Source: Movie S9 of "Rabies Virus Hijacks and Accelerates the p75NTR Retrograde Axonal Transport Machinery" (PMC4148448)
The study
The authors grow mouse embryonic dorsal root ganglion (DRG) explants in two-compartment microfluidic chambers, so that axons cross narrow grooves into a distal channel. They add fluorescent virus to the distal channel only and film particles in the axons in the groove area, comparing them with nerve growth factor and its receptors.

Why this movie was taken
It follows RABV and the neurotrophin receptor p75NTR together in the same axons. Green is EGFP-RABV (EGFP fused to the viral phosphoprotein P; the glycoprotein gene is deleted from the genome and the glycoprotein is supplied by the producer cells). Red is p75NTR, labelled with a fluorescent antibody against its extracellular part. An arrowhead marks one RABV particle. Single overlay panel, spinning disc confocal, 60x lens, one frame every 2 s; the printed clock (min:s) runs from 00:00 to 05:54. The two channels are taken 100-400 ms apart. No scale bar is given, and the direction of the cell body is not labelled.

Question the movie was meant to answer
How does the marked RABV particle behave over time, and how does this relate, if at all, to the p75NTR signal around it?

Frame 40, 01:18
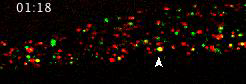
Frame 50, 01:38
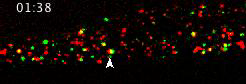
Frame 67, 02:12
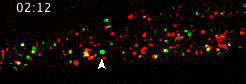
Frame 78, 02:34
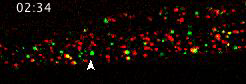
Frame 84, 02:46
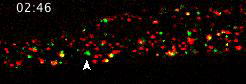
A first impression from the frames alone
One double-positive spot resolves into two parts that move in opposite directions. The frames show a single bright double-positive spot at 02:00, and by 02:10 a compact receptor-poor virus with a receptor-rich, still virus-positive cluster ahead. The notes place the split at 02:06, with the virus backing up until 02:10 while the other part goes forward. Separation this wide is too large for the channel delay. The forward part keeps some virus signal, so the spot may have held two virions, or two coupled carriers. Inference: endosome fission or uncoupling under opposing motors. A receptor carrier arriving from behind at the same moment means a swap in the crowd is not excluded.

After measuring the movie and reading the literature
Two virus carriers join, travel, then separate
In one event in one movie, a stalled rabies virus in a nerve fibre was joined by a receptor-bearing carrier that already held virus signal, moved with it for about a minute, and stayed behind when the receptor part went on, still holding virus signal.

What cannot be tested comes first: without a membrane marker, docking cannot be told from fusion and fission, and display clipping makes brightness semi-quantitative. Everything below is one event in one movie.

The split is real. At frames 62-63 the marked virus is one compact green and red spot. Frame 64 (02:06) shows separate green lobes, and by frame 67 a receptor-poor virus and a receptor-rich, virus-positive body lie 16 px apart. Other double-positive spots have a red-green offset of -0.3 +/- 0.7 px (n=418), so the channel lag is too small. For about three frames the virus backs up 10 px while the other part goes forward; the virus then comes back and slowly stalls.

The start explains the end. Until about frame 28 the virus is nearly still and receptor-poor. A receptor carrier with its own virus signal arrives and joins it. The pair moves as one spot for 35 frames and 61 px, leaving almost nothing at the old site. After the split, both bodies have virus signal; the kymograph shows a Y, then an inverted Y. A further receptor carrier arrives at the moment of the split, but its green (914-1588) is well below that of the forward part (3287-4490). It may still have disturbed the pair, and frame 65, with diffuse green, is a gap in the track.

A control run speaks partly against the brightness argument. Of four other stalled spots, one rose 1.41-fold, as much as the marked virus at the join (1.35), with a yellow carrier beside it; the marked virus track later fell further with no separation seen than it did at the split. I therefore rest the two-body reading on positions. Long receptor overlap with movement was seen once; the other 8 episodes on the marked virus lasted 1-4 frames, and 18 on the control spots lasted 1-6. One carrier stayed about 20 frames beside a green spot without moving it.

So 'two coupled carriers' is the likeliest reading (0.65); 'endosome fission' and 'opposing motors' are untested. The source paper already reports arrival, merging and departure of p75NTR and suggests several virions per endosome. Left as new is only that the receptor body held virus signal on arrival and on departure, so 'a single RABV particle' is probably incomplete for this event. No clear repeat was found in S7 or S8.

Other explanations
1. Endosome fusion then fission with sorting of receptor and virus. Predicts the same traces; not excluded. About 0.2.
2. Crowd swap: the forward virus belongs to the carrier arriving at frames 57-63. Against: its green is 914-1588 versus 3287-4490 in the forward part, and frame 64 shows a separate third lobe. For: frame 65 is diffuse and that carrier joins the forward red cluster. About 0.1.
3. A single virus gains and loses p75NTR (source caption). Against: green in the arriving and in the leaving receptor body. For: brightness change alone is not decisive. About 0.04.
4. Chance overlap in different axons or planes. Against: shared leftward run of about 48 px in frames 43-50 with nothing left behind. For: long side-by-side stay near x=205. Under 0.03.
5. Channel lag or bleed-through. Against: 16 px gap; red at the centre of the separated bright virus is near zero (median 4.5). Under 0.01.

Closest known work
Nearest: PMC4148448 (opened). Same movie: merging with p75NTR, movement, loss of p75NTR, and the idea of several virions per p75 endosome. New here: in this one event the receptor body carries its own virus signal both on arrival and on departure.
PMC6070286 (opened, keyword passages only): RABV particle tracking in axons; no join/split event in those passages.
PMC4963122 (opened, keyword passages only): rVSV with RABV G moving with transferrin in DRG axons; no join/split event in those passages.
PMC5167257 (opened, passages): kymograph tool; calls merging and splitting 'ubiquitous' in sub-cellular processes.
PMC9882315 (abstract opening only): hitchhiking on early endosomes in fungi.
PMC4674899 (abstract opening only): tethered axonal endosomes stall and detach.

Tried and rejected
Brightness as proof of two virions: not decisive. A control spot rose 1.41-fold (versus 1.35 at the join) and the marked virus track later fell to 0.74 with no separation seen.
Spot width as a sign of two bodies: 1.4-1.5 x 1.1-1.2 px while double, 1.41 x 1.08 after; not informative.
Lasting red-green offset: -0.14 px at frames 30-43, -0.77 at 50-58, within the control spread.
Second join/split near x=55 (frames 28-50): green with green, no p75, not clean.
Long contact near x=205 (frames 56-78): yellow beside green, no tow.
S7 and S8 kymographs: no clear repeat.

